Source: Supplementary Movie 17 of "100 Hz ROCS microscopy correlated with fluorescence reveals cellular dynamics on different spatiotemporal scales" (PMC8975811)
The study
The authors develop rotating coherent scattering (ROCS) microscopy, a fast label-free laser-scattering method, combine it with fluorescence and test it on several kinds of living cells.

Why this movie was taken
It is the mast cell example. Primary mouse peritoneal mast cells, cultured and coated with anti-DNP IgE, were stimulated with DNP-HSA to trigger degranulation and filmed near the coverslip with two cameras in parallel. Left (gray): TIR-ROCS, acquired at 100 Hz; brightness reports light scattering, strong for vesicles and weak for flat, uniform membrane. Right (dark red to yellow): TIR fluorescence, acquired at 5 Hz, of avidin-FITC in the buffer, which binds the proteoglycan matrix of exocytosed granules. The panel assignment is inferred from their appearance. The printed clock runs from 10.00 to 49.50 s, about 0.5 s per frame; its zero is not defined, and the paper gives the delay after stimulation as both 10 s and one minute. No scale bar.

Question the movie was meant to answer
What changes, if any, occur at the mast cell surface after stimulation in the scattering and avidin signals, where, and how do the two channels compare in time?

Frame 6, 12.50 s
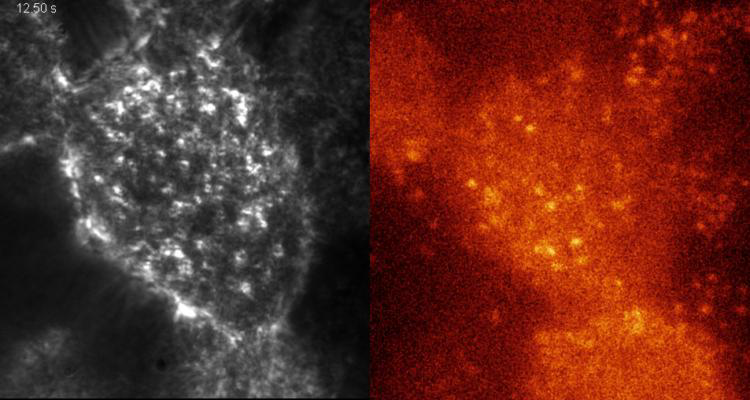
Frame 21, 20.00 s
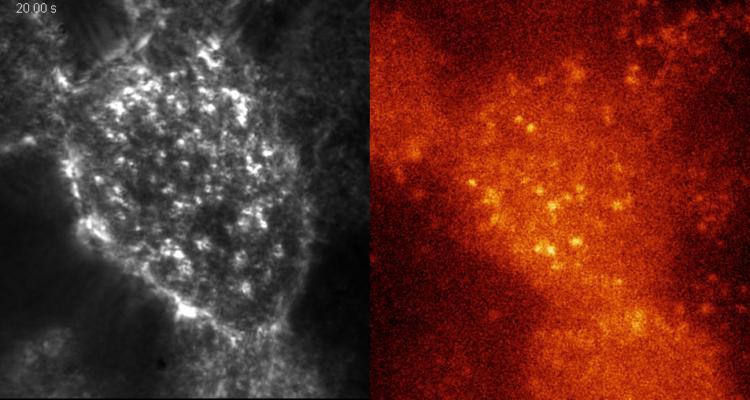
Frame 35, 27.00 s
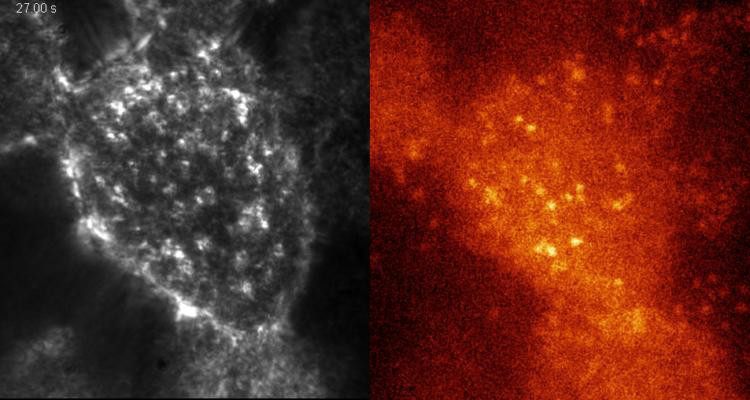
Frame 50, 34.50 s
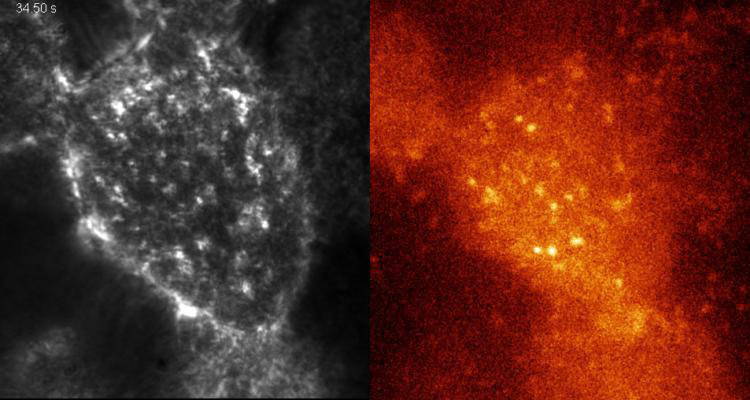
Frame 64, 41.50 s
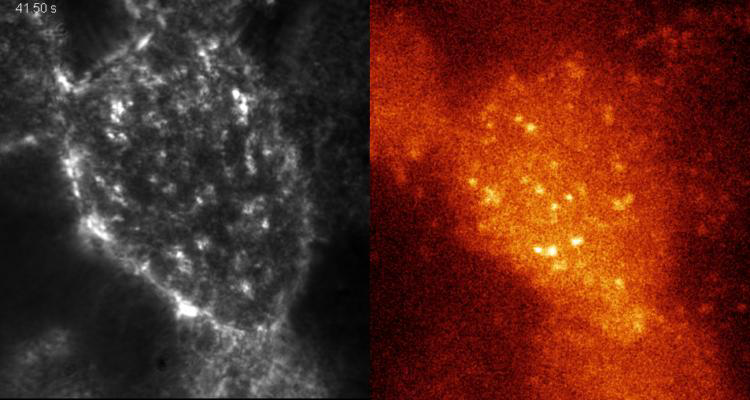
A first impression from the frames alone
Avidin signal goes down, not up, where a granule's scattering vanishes. Avidin was meant to light up matrix newly exposed by fusion. In the frames and the measurements in the notes, scattering losses are instead followed by small dark patches in the avidin haze or by fading of an existing punctum (near 16, 28.5, 32.5 and 40.5 s): 24 of 59 sites lose more than 5% and one gains. No secure new punctum appears. Possible explanations (inference) are a swelling granule displacing fluorescent cytoplasm or membrane-gap fluid, loss of already labelled matrix, a pore too small for avidin, or retreat of the granule from the evanescent field. If swelling is the cause, the haze would act as a negative stain for granule volume.

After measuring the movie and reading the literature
Avidin haze darkens at some vanishing granules
In one stimulated mast cell, the avidin glow fell by more than 5% at 17 of 51 spots where a granule abruptly stopped scattering light and rose that much at none, and the apparent delay between the two signals looks like a mismatch between the movie's two time bases.

What causes the effect below could not be tested: the movie has no membrane, volume or pore marker, no no-avidin control, and no second cell with both channels.

Mast cell granules hold a matrix that avidin binds once exposed. The source paper reads sudden scattering losses as pores opening, which avidin then fills. The first reader saw the avidin haze darken instead.

The darkening is real but partial. I located abrupt scattering losses without looking at avidin. On average the avidin image shows a dark patch at the same spot, beyond random-time and shuffled-site controls. After correcting the time base, 17 of 51 sites lose more than 5% and none gains as much; the mean is -3.4%. Without correction the sign is the same but weaker, 10 of 60 against 3. Searched the other way, 38 of 118 avidin drops follow a recent scattering loss, against 7 expected; 71 have none nearby. Across the whole movie, 75 lost scattering spots show no net avidin change. This is thus not a rule for every granule.

The delay is doubtful. It grows from zero to about five frames along a line with half-frame scatter in 34 of 40 pairs, as if the avidin panel were stretched by 8.3%. A correlation map of the two channels shows the same tilt. I infer mismatched time bases; no timing mark outside the cell confirms it. On that basis avidin falls within about one frame of the scattering loss.

What might it mean? Leaked laser light is unlikely: most bright edges have little avidin counterpart and scattering gains bring no avidin gain. Release of labelled material fits sites that begin bright. It does not fit the sites that end below the surrounding haze, 7 of the 17. Beside two events a bright punctum shifts next to a new dark hole. A cavity that swells or empties explains these best, at about 40%. Loss of labelled material, retreat from the coverslip and locally boosted excitation remain open.

The paper does not report the drop. Its example of filling crosses two puncta already bright at the first frame. They do gain locally (1.43 to 1.56 and 1.53 to 1.65), but much of the plotted rise is the general 30% haze increase. If the time base is mismatched, the claim that fluorescence follows scattering needs checking against raw time stamps.

The nearest paper opened is negative contrast imaging of mast cell granules in cytosolic GFP. What is left as new is a drop timed to single scattering losses. A decisive test would add a cytosolic dye and a granule-membrane marker on hardware-synchronised cameras, with a no-avidin control.

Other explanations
1. Loss of already labelled or autofluorescent granule material (about 27%). For: some sites start bright and return to surroundings (1.26 to 0.99, 1.11 to 1.04). Against: 7 of 17 end below the haze. May coexist.
2. Retreat of the site from the evanescent field (about 15%). For: lowers both signals together. Against: does not obviously move neighbours. Not excluded.
3. Optical (about 13%): laser leak, or locally boosted excitation by the scatterer. For: no delay after retiming; static correlation 0.46-0.49 between channels. Against: most stable bright scattering edges have almost no avidin counterpart (scattering 248 vs 107, avidin 238 vs 228; 211 vs 97, avidin 180 vs 186), and 30 scattering gains give -1.0 +/- 0.7%, no gain. Leak is unlikely; boosted excitation is not excluded.
4. Bleaching or drift (<5%). Against: cell haze rises 30%; time and site controls flat.
5. Pore too small for avidin: explains a missing rise, not a drop.
6. For the lag: a true biological delay that lengthens (about 15%). Against: linear with half-frame scatter.

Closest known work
Nearest opened: PMC4800307, negative contrast imaging of mast cell granules as dark bodies in cytosolic GFP. Same: granule as a gap in a fluorescent haze. Differs: expressed dye, confocal, for structure; the authors say degranulation is hard to detect precisely by it alone. Left as new: drops timed to single scattering losses, with avidin, in one cell.
PMC8975811 (source, opened): same movie; reports scattering loss and gradual avidin filling, not the drop or the time slip.
PMC6048188 (opened): exocytosis generally seen as loss of a granule probe's fluorescence, or a gain with pHluorins.
PMC5681557 (not opened; abstract opening only): compound exocytosis in mast cells.
Granule swelling at fusion is recalled, not tested here.

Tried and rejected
- Same-clock averaging: only -1.6% and an apparent 1.5 s delay.
- Laser leak as the whole explanation: disfavoured by bright edges and scattering gains.
- Step-size dependence: weak (r = 0.24), not used as support.
- Whole-movie census of 75 lost scattering puncta: no net avidin change (1.041 to 1.042), against a lasting effect at all granules.
- Timing marks outside the central cell: no usable signal.
- The rise at (250,166), 1.36 to 1.54 at a scattering loss, looked like filling; it pairs with a drop 9-12 px away in the same window, so it is probably a moved punctum, but a local gain is not excluded.
- Movie 19: fluorescence updates every 25 displayed frames over 2.5 s, too short to test an 8% slip.

